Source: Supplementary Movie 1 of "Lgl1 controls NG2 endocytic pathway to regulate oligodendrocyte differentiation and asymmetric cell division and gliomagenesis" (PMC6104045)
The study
The authors delete the polarity gene Lgl1 in mouse oligodendrocyte progenitor cells (OPC) and test what this does to their division, differentiation and handling of NG2, a membrane-spanning proteoglycan that marks OPC.

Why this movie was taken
To follow NG2 that was labelled at the cell surface, in cultured living Lgl1 conditional knockout OPC placed in differentiation medium, at 37°C and 5% CO2. NG2 was labelled live with an antibody to its extracellular domain plus an Alexa Fluor 488 secondary antibody; it appears as white dots on black. Imaging is by TIRF, which excites fluorophores within about 100 nm of the glass, so the authors take dots in sharp focus to be at the imaged membrane. Single panel, one channel, no wild-type control in this file. Frames are stated to be 20 min apart for up to 10 h; the file has 40 frames, which does not fit this exactly, so the total time is unsure. No clock or scale bar is visible in the first and last frames.

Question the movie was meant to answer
How does the labelled NG2 near the membrane behave over time in cells lacking Lgl1?

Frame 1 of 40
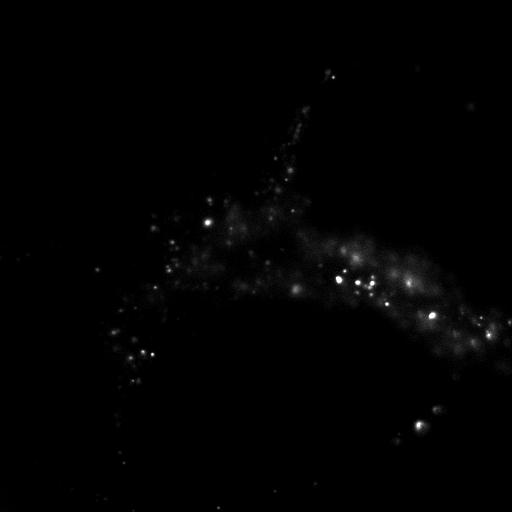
An oligodendrocyte progenitor, or possibly more than one in contact, carries antibody-tagged NG2 along a broad arching stretch of cell and out into thinner processes; about three-fifths of the label lies in the hazy right arm. NG2 spans the membrane, with a large ectodomain facing outward. In other work progenitors down-regulate NG2 as they differentiate and the protease ADAM10 sheds its ectodomain (PMC4227637), while in fibroblasts the adaptor Stonin1 drives its endocytosis (PMC4600748). The differentiation medium should push these cells toward loss, and the movie asks how NG2 is handled near the membrane when the polarity protein Lgl1 is missing. Only NG2 exposed during labelling can be seen, so newly made protein stays dark, and shedding would remove the tag.

NG2 is already in discrete clusters rather than an even coat. The brightest, sharpest ones gather in the broad region, probably at or just beneath the adherent membrane, while small puncta line the thin processes. Blurred spots and haze probably come from NG2 further from the glass, on raised membrane or in endosomes. The two-layer antibody can itself crosslink NG2; crosslinking sends other receptors into endocytosis and on to lysosomes (PMC4700114), so the clustering cannot be credited to Lgl1 loss. Puncta away from the cell may be antibody aggregates or membrane left behind. One frame cannot separate surface clusters from vesicles docked below; their persistence and movement may help.

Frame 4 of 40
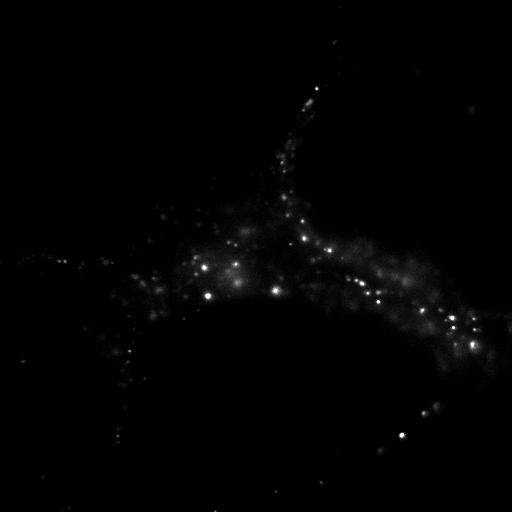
The progenitor is redistributing its tagged NG2 while keeping its broad shape, so the labelled pool is mobile. Most bright clusters in the broad region occupy new positions at each time point, too far apart in time to be paired reliably. Endosomes moving along microtubules would explain this better than slow diffusion of surface clusters, but clusters could also enter and leave the thin layer TIRF excites. A bright cluster in the lower part of the broad region first dims near its site, and the next bright one lies two to three cluster widths away, so firm anchoring at an adhesion is not evident there.

NG2 beads now line a thin process on the left more clearly. Below the broad region, a bright punctum edges outward in a row that briefly joins the cell by a faint strand. Those puncta probably mark a thin process, not detached debris, though the process itself may be shifting. Faint isolated spots away from the cell barely move, consistent with material stuck to the glass. There is no clear net loss of NG2 yet.

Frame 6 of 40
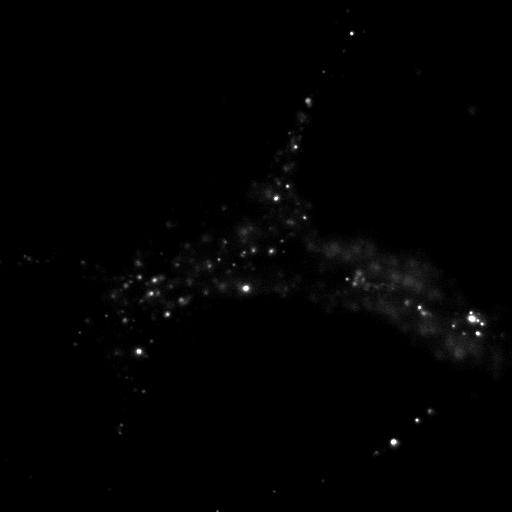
The progenitor keeps reshuffling its tagged NG2 while its outline stays much the same. In the broad region, almost every bright cluster changes position at each time point, and no cluster in its lower part keeps a site through both, so lasting anchoring or docking there is not evident.

Sharp puncta become more numerous toward the left end of the broad region and beside the base of the upper process, and a bright one now sits far out along that process. On the right arm, the midsection loses several sharp puncta, and a tight group appears near its far end. Endosomal transport in several directions probably explains this, though passage through the TIRF layer could add to it.

The row of puncta below the cell behaves differently: its members creep outward in unchanged order while the isolated spot stays still. Shared slow movement suggests that they ride on a shifting process or membrane, rather than travelling as separate vesicles. Net NG2 loss is still not evident.

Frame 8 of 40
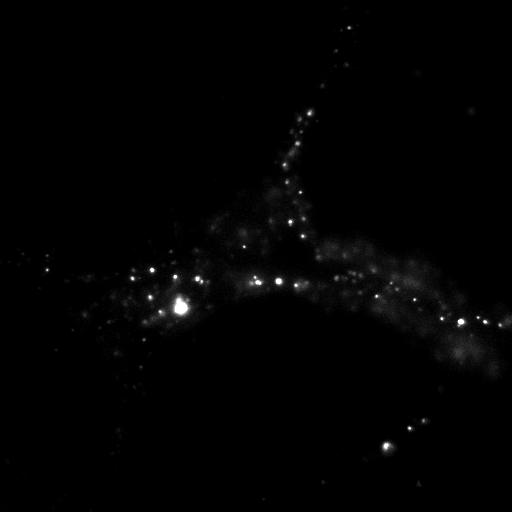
The progenitor brings a large amount of tagged NG2 close to the glass in the left part of the broad region, where a lobed, intensely bright cluster now lies among what were only smaller puncta. The labelled signal across that part almost doubles in this one time point, while spots fixed to the glass do not brighten. Packing together puncta that were already visible would not add signal, so a deeper endosomal compartment probably entered the TIRF layer. The bright cluster just outward of it, nearly in place one time point earlier, is gone, so it may also have moved inward and joined; antibody crosslinking could promote such gathering.

Other sharp puncta now string along the lower edge of the broad region, the upper process and the right arm, as cargo on microtubule bundles probably would. The right arm's midsection regained puncta, so the earlier loss there was temporary. Its haze barely changes, suggesting a less mobile or deeper pool.

Small puncta thin out in the upper broad region, but redistribution could explain this without net NG2 loss. The row below keeps creeping outward.

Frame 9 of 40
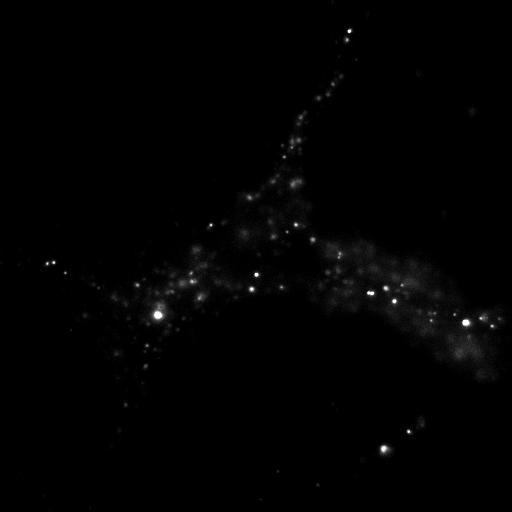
The progenitor does not keep the large NG2 cluster near the glass. The lobed cluster in the left part of the broad region is gone, and a smaller bright one with a faint halo sits a short way outward, amid more small, blurred puncta. The labelled signal of that part falls by more than a third in the same step, so most of the compartment probably withdrew from the TIRF layer; what remains may be the same body displaced outward. Its appearance was therefore a brief visit to the membrane, not lasting consolidation.

Most of the bright string along the lower edge is also gone, while puncta now line the upper-left margin of the broad region and extend along the upper process, with a bright pair far out. The earlier thinning there was therefore temporary, arguing against local NG2 loss. This turnover fits endosomes moving both along the cell and toward and away from the glass.

On the right arm, one bright cluster stays almost in place while its neighbours rearrange, so it may be docked or it may be a replacement. The haze persists, and the row below keeps creeping.

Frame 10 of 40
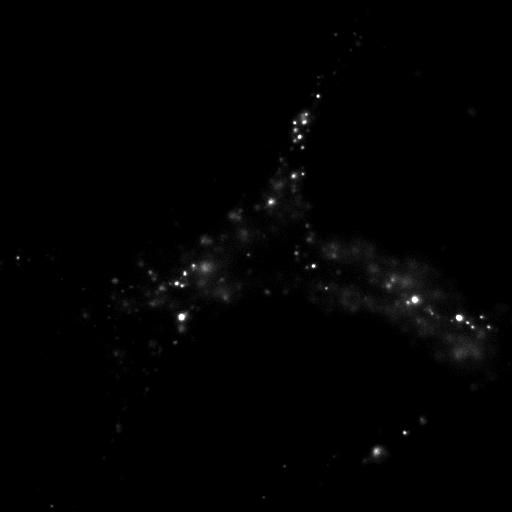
The progenitor keeps tagged NG2 in motion, now concentrating sharp puncta in the inner half of the upper process while the bright pair far out disappears. Inward endosomal transport could explain this, but blurred puncta already lay there, so some may simply have come nearer the glass as vesicles or the process settled.

In the left part of the broad region, a large bright cluster with a dim companion lies slightly farther inward, plausibly the same compartment displaced. The sharp puncta near the lower edge are gone. On the right arm, the bright cluster near the end has shifted only slightly, favouring tethering or slow movement, while a new bright one appears in the midsection, perhaps from merged neighbours.

The row below no longer moves as a unit: its outermost member advances most and the innermost hardly moves. A stretching process would fit better than uniform drift, though independent movement is possible. Clear net NG2 loss is still not evident.

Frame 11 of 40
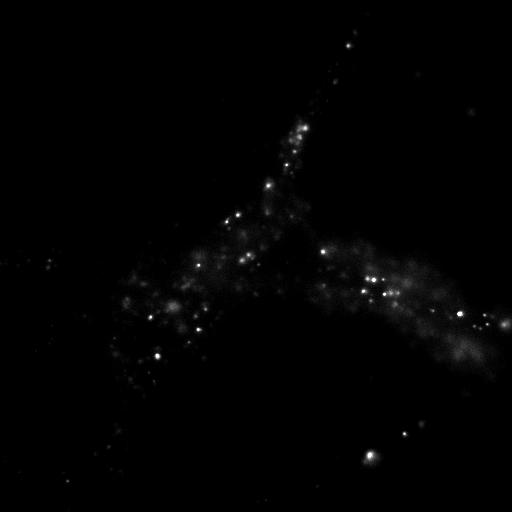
The progenitor keeps some NG2-bearing compartments in place while moving or rearranging others. On the right arm, the bright cluster near the far end has barely moved for another time point, which strengthens tethering or docking over replacement. The bright midsection cluster next to it is gone, and a group of smaller sharp puncta now lies nearer the broad region. The cluster may have split and travelled inward as endosomes, or other vesicles may have entered the TIRF layer; the interval is too long to tell.

In the left part of the broad region, the large cluster has again lasted only briefly. A smaller bright one sits farther outward, and a blurred one nearby may be the same compartment lifted from the glass. The upper process keeps its packed puncta, now slightly farther inward and less sharp.

In the row below, the outermost member advances, the middle one stays almost still and the innermost closes on it. That weakens simple stretching and favours partly independent movement. Net NG2 loss is still not evident.

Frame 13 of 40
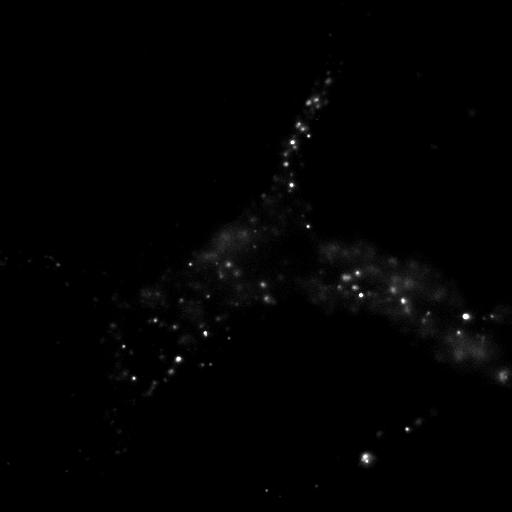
The progenitor spreads tagged NG2 into its left end, which starts to fan out: small puncta there nearly double in number, from about 18 to 31, and cover a wider patch beyond the bright broad region. A flattening or advancing sheet of membrane would explain this, since only membrane and vesicles near the glass are lit, though vesicle traffic into an existing sheet would look similar.

The upper process spreads the NG2 that had packed in its inner part. First dimmer puncta appear farther out and brighter ones near its base, then a sharp beaded line fills much of the process. Endosomes leaving in both directions would explain this, although the far-out punctum vanishes and could have contributed.

Along the upper-left margin, sharp puncta give way to haze, so their NG2 probably moved away from the glass. Bright clusters string briefly along the lower edge, then thin out. On the right arm, the long-lived cluster barely shifts, still favouring tethering.

Below the cell, a faint punctum moves steadily outward from the arm as the middle one edges back inward, supporting a thin process carrying independently moving cargo. The outermost spot resolves into several subunits. Clear net NG2 loss is not evident.

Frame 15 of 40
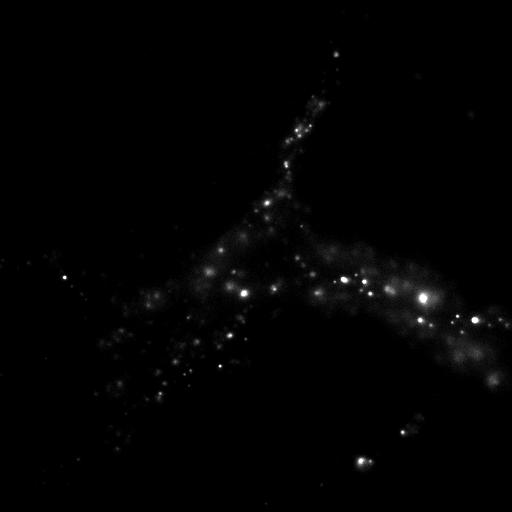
The progenitor brings more tagged NG2 near the glass along its right arm. The arm's labelled signal rises by about a third over two time points, haze included, while fixed spots do not brighten, so the arm or its vesicles probably settled closer to the membrane. The scattered puncta in its inner half give way to one intense, lobed cluster, followed by three separate bright puncta. Crowding and dispersing endosomes could contribute, but some of that cluster probably rose from deeper in the arm. A larger cluster with a halo then appears farther along; it may be part of that group travelling outward, or another compartment reaching the TIRF layer.

The long-lived cluster holds position, then appears to shift slightly outward, so any tether is loose, or a replacement has taken over.

In the broad region, the upper-left haze gives way to discrete puncta, and small puncta keep multiplying across the fanned-out left end. The upper process now has a compact group midway and a lone punctum far out.

Below the cell, the middle punctum resumes outward movement while a companion separates from the outermost cluster, supporting separate vesicles or surface clusters. Clear net NG2 loss is still not evident.

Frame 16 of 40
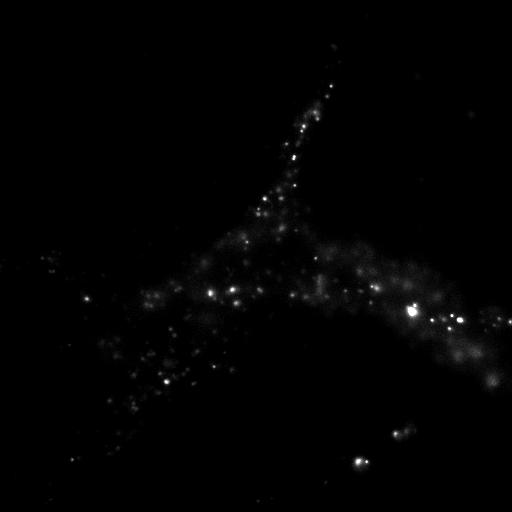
The progenitor disperses the bright NG2 puncta in the right arm's inner half, leaving mostly dimmer ones and a small pair, so that gathering was brief too. The large compartment farther along appears slightly inward and toward the lower edge, with a small satellite beside it. If it is the same one, outward travel did not continue; the satellite could be docking or budding.

The long-lived cluster, or its replacement, now lies clearly inward. This weakens my case for tethering and favours a slow or intermittently moving endosome. The haze beyond it stays put, so the whole arm has probably not retracted.

A faint short streak crosses the base of the right arm, perhaps a tubular endosome or a vesicle moving during exposure. In the upper process, the compact group spreads into a beaded line, again fitting transport along its length.

Below the cell, the faint trailing punctum nearly catches the middle one while the outermost cluster barely moves, supporting independent movement. Clear net NG2 loss is still not evident.

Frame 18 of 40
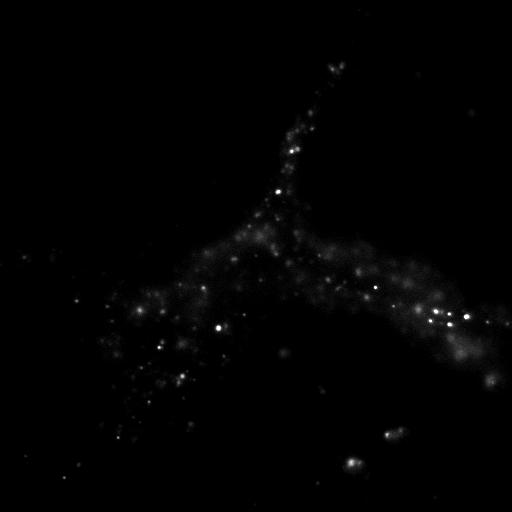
The progenitor withdraws from the glass, or breaks up, its large NG2 compartment on the right arm. The compartment first shifts slightly outward and rounds up as its satellite disappears, then only a blurred spot remains, with an extra sharp punctum just beyond it. The arm loses about a fifth of its labelled signal in that last step, so an endosome moving deeper fits better than simple splitting. Beyond it, a small group of sharp puncta largely keeps its arrangement over all three time points, so some compartments are probably confined there. The long-lived one drifts back outward, fitting a loose hold.

At the arm's base, a bright cluster briefly carries a short curved tail, then vanishes. This again suggests a tubular endosome or a vesicle moving during exposure. In the upper process, puncta gather into a compact group and spread again.

Below the cell, all the row's members shift outward, so a shared moving process or membrane regains support beside independent movement. Clear net NG2 loss is still not evident.

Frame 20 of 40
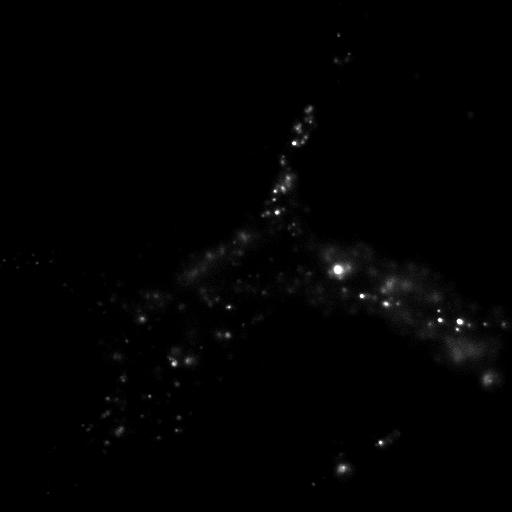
The progenitor brings one very bright, rounded NG2 compartment close to the glass where the upper process meets the right arm. It was not evident there at frame 18, and its arrival adds signal while the rest of the area does not dim, so it probably rose from deeper in the cell and was not assembled from visible puncta. One time point later, a similar haloed compartment lies a short way into the arm, probably the same one displaced outward. A multivesicular or late endosome filled with internalised antibody-bound NG2 would fit, though a dense patch of membrane remains possible.

The upper process packs sharp puncta near its base as labelling dims along the adjoining broad-region margin. NG2 may have moved up into the process, but depth changes could produce the same shift. Small puncta stay scattered over the fanned-out left end. On the arm, the confined group draws together and then separates, so that confinement was loose; the haze beyond it holds.

Below the cell, the two brightest groups creep outward in similar steps, supporting a shared shifting process. The middle group's dim companion lags behind, so some independent motion remains. Net NG2 loss is still not evident.

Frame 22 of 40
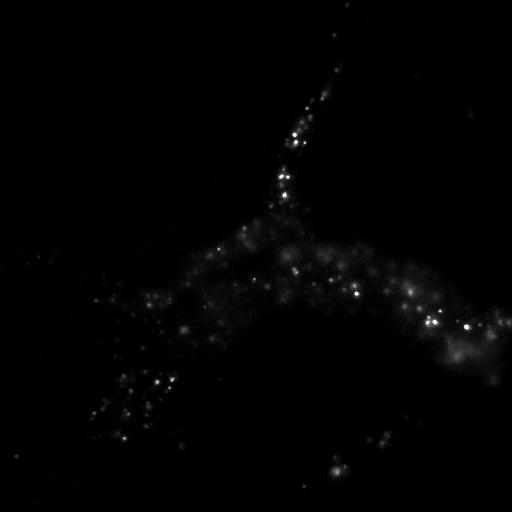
The progenitor reverses its largest NG2 compartment. Instead of continuing into the right arm, the haloed body moves inward toward the junction with the upper process, and one time point later it is gone. A blurred patch farther along that path could be the same compartment lifted from the glass, or it may have dispersed into nearby puncta. A reversal fits a late endosome on microtubules better than a fixed membrane patch.

Farther along the arm, a trio of sharp puncta rearranges without leaving its patch, supporting loose confinement. The rounded body at the arm's lower edge fades nearly in place while the neighbouring haze persists, so withdrawal from the TIRF layer is likelier than travel along the arm.

The upper process spreads its puncta into a beaded line, then regroups them in two places. On the left, sharp puncta shift toward the lower end of the broad region. Below, the outermost group creeps outward, but the middle group dims and loses its order. Net NG2 loss is still not evident.

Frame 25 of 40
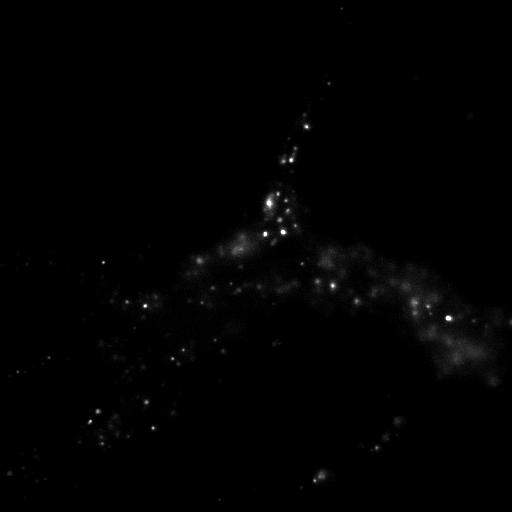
The progenitor shifts tagged NG2 toward the base of its upper process, where transport along the process meets the broad region. The two packed groups first spread into a beaded line, then dimmer puncta crowd near the base. A bright, haloed compartment finally appears there amid sharp puncta, while the outer process becomes sparse. Inward-moving endosomes crowding or fusing would fit, but this could also be the earlier haloed late-endosome candidate returning to the glass.

On the right arm, the trio keeps its patch for two more time points, then disperses or leaves the TIRF layer, so its confinement was temporary. A bright neighbour edges inward while the haze persists.

At the broad region's lower-left end, puncta extend farther outward, and two faint ones beyond it barely move, perhaps marking thin processes. Below the cell, the outermost group pauses, then advances as the middle group strings into a line, supporting a thin process with some independently moving cargo. The labelled signal is about a seventh lower than at frame 22, mostly on the right arm. Spots fixed to the glass have faded too, so bleaching or withdrawal from the TIRF layer could explain the dip without net NG2 loss.

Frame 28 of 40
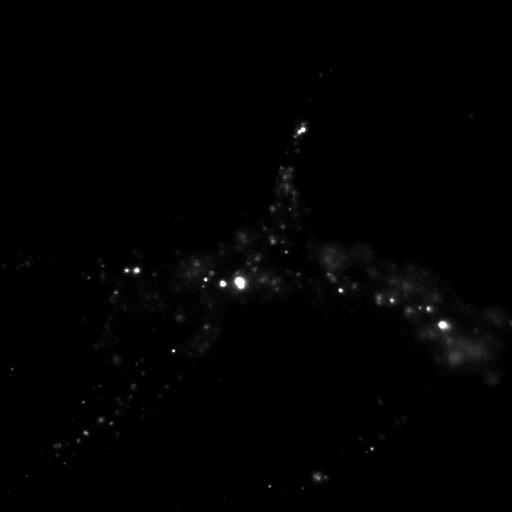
The progenitor probably carries a large NG2 compartment out of the base of its upper process and into the broad region. A bright body lies farther inward at each time point, takes a shorter last step, and ends near the lower edge, very bright beside a smaller companion. That path fits inward transport of a late endosome along microtubules. Its final brightening comes as the surrounding broad region dims, so it probably gathered nearby NG2 as well. However, other bright puncta lay along the route, so its identity and any fusion remain uncertain.

The upper process still gathers NG2 farther out, where a dim group tightens into a bright pair at nearly the same site; below it, puncta become dimmer and less sharp. On the right arm, the brightest compartment edges inward and then back while a small neighbour barely moves, so loose confinement returns beside slow motion. The arm's outer haze also persists.

On the left, puncta form a bright pair and trail toward the lower-left end, and the part of the cell left of the junction now carries about half of the label. The row below barely creeps. Large compartments brighten without clear net NG2 loss.

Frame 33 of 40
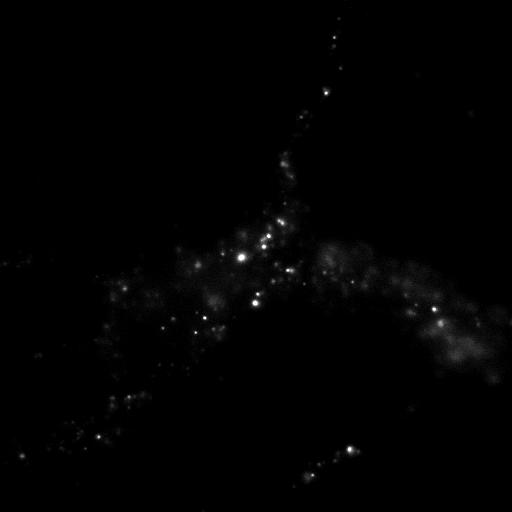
The progenitor does not keep its brightest NG2 compartment: the large body near the lower edge of the broad region is replaced within one time point by several smaller bright clusters. The region around it brightens as the body goes, so dividing or dispersing is likelier than sinking out of the TIRF layer. For three time points a loose group near that edge keeps re-forming, then disperses. One large and several small clusters now lie closer to the upper process. Diffuse label also spreads through the left broad region, as a flattening sheet would show, and that part of the cell now holds about half of all label against two-fifths in the right arm.

In the upper process, the tight pair shifts slightly inward, then puncta string along its length, farther out than before, so two-way endosomal transport still explains this best.

On the right arm, the bright compartment stays almost in place as it dims, favouring tethering with some withdrawal from the glass. Nearer the junction, puncta gather and thin out again.

Below the cell, a faint haloed punctum moves steadily outward and brightens, while the outermost group barely creeps, supporting independent cargo. Toward the lower-left end, bright puncta appear, then mostly dim. Net NG2 loss is still not evident.

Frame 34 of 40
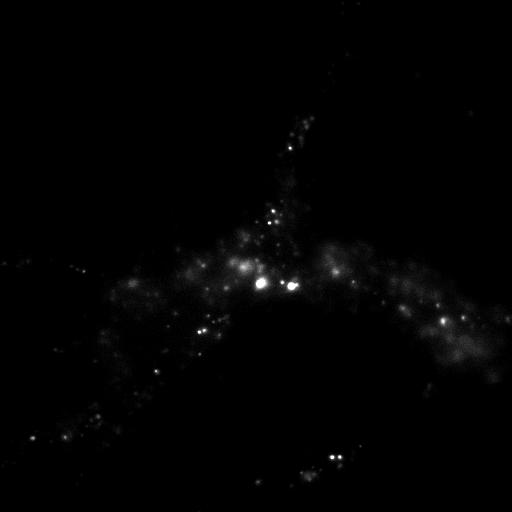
The progenitor again brings large NG2 compartments to the glass near the lower edge of the broad region. Two very bright bodies now lie there, one with a small bud-like lobe, while the bright puncta toward the upper process have gone and a blurred mass sits just above. The whole cell's labelled signal rises by about a fifth in this one step and that of fixed spots does not, so deeper endosomes probably entered the TIRF layer. Inward-moving endosomes crowding together may have contributed, and the bodies could also be the two earlier large clusters displaced. The lobe could be docking or budding.

The upper process loses its outer puncta as a group appears midway along it, consistent with inward transport. On the right arm, the dimmed compartment brightens almost in place, which favours tethering with small changes in depth.

Below the cell, the haloed punctum and its companion probably become the tight pair now slightly farther outward. A faint punctum appears beyond the outermost group, which barely moves, so cargo may pass it. On the left, new puncta line up with distant ones, probably marking a thin process. Net NG2 loss is still not evident.

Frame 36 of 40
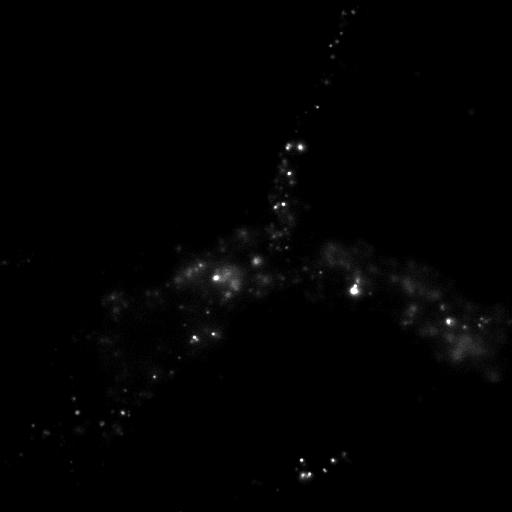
The progenitor clears both of its large NG2 bodies from the lower edge of the broad region within one time point, so that visit was also brief. The left broad region loses over a quarter of its signal in that step, so at least part of this NG2 probably sank out of the TIRF layer. A bright, lobed body then appears at the base of the upper process, and next one lies in the inner right arm. If this is the same late-endosome candidate, it turned between branches while keeping an attached partner, but the interval is too long to exclude different compartments.

The upper process spreads its puncta into a beaded line, then shows sharp puncta all along it, far outward, with a bright pair midway. Outward transport probably contributes. On the right arm, the tethered compartment and the haze barely change.

Below the cell, the tight pair separates and the outermost group resolves into a pair with a new neighbour beside it, while the punctum beyond fades. Cargo therefore rearranges independently even where the group as a whole barely advances. Puncta also multiply toward the lower-left end. Net NG2 loss is still not evident.

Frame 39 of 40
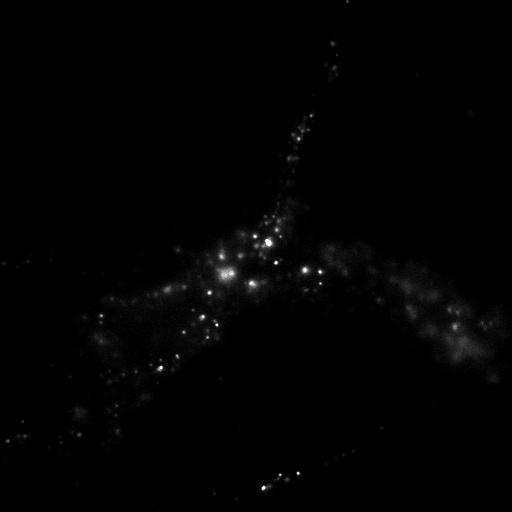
The progenitor appears to be drawing tagged NG2 inward from two branches toward their junction. In the upper process, a bright body lies far out, then midway, then at the base amid crowded puncta, while the outer process thins. On the right arm, the lobed body dims and loses its partner, and a similar compartment then lies progressively nearer the junction. Both sequences fit late endosomes carried inward along microtubules, though identity across these intervals remains uncertain.

In the left broad region, a large haloed compartment sharpens within persistent haze, so it probably came closer to the glass or gathered there. That side of the cell now holds nearly two-thirds of the label as the right arm dims. The arm's tethered compartment edges outward and dims while its outer haze holds.

Below the cell, the outermost group and its followers now advance several times faster than over the preceding time points, and faint puncta trail back toward the arm, as a thin process that resumes extending would show. Near the movie's end, net NG2 loss is still not evident; without a wild-type control, this traffic cannot be credited to Lgl1 loss.

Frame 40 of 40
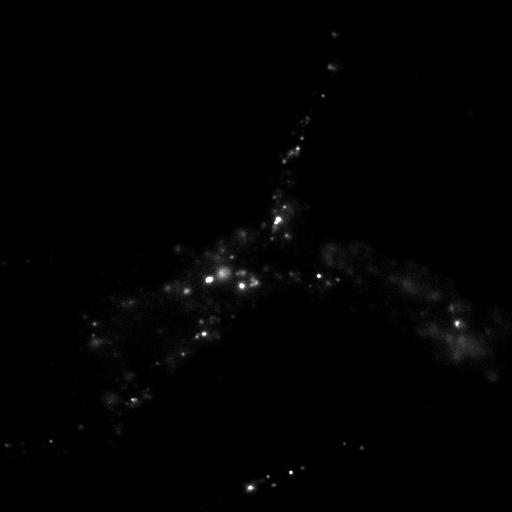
The progenitor does not sustain the inward gathering I inferred at the last note. The bright body at the base of the upper process now lies slightly outward with a small lobe, and the one nearing the junction from the right arm has dispersed, sunk or moved on. The process's midway group does shift inward, so traffic remains two-way.

In the left broad region, the large haloed compartment stays in place but blurs, probably withdrawing from the glass, while a compact bright body appears beside it, perhaps split off or newly arrived. The right arm's tethered compartment barely moves and brightens as its outer haze persists, but the arm as a whole holds about half the label it showed at the start. Below the cell, the outermost group and its followers again advance, still fast and by unequal steps, fitting an extending process with some independent cargo.

The movie ends with NG2 still near the membrane, clustered and mobile. The total is within about 5% of the first frame, but most of it now lies left of the junction. That fits internalised NG2 being shuttled in endosomes as the cell changes its contact with the glass, but cannot prove uptake, exclude antibody-driven clustering or show what Lgl1 contributes.

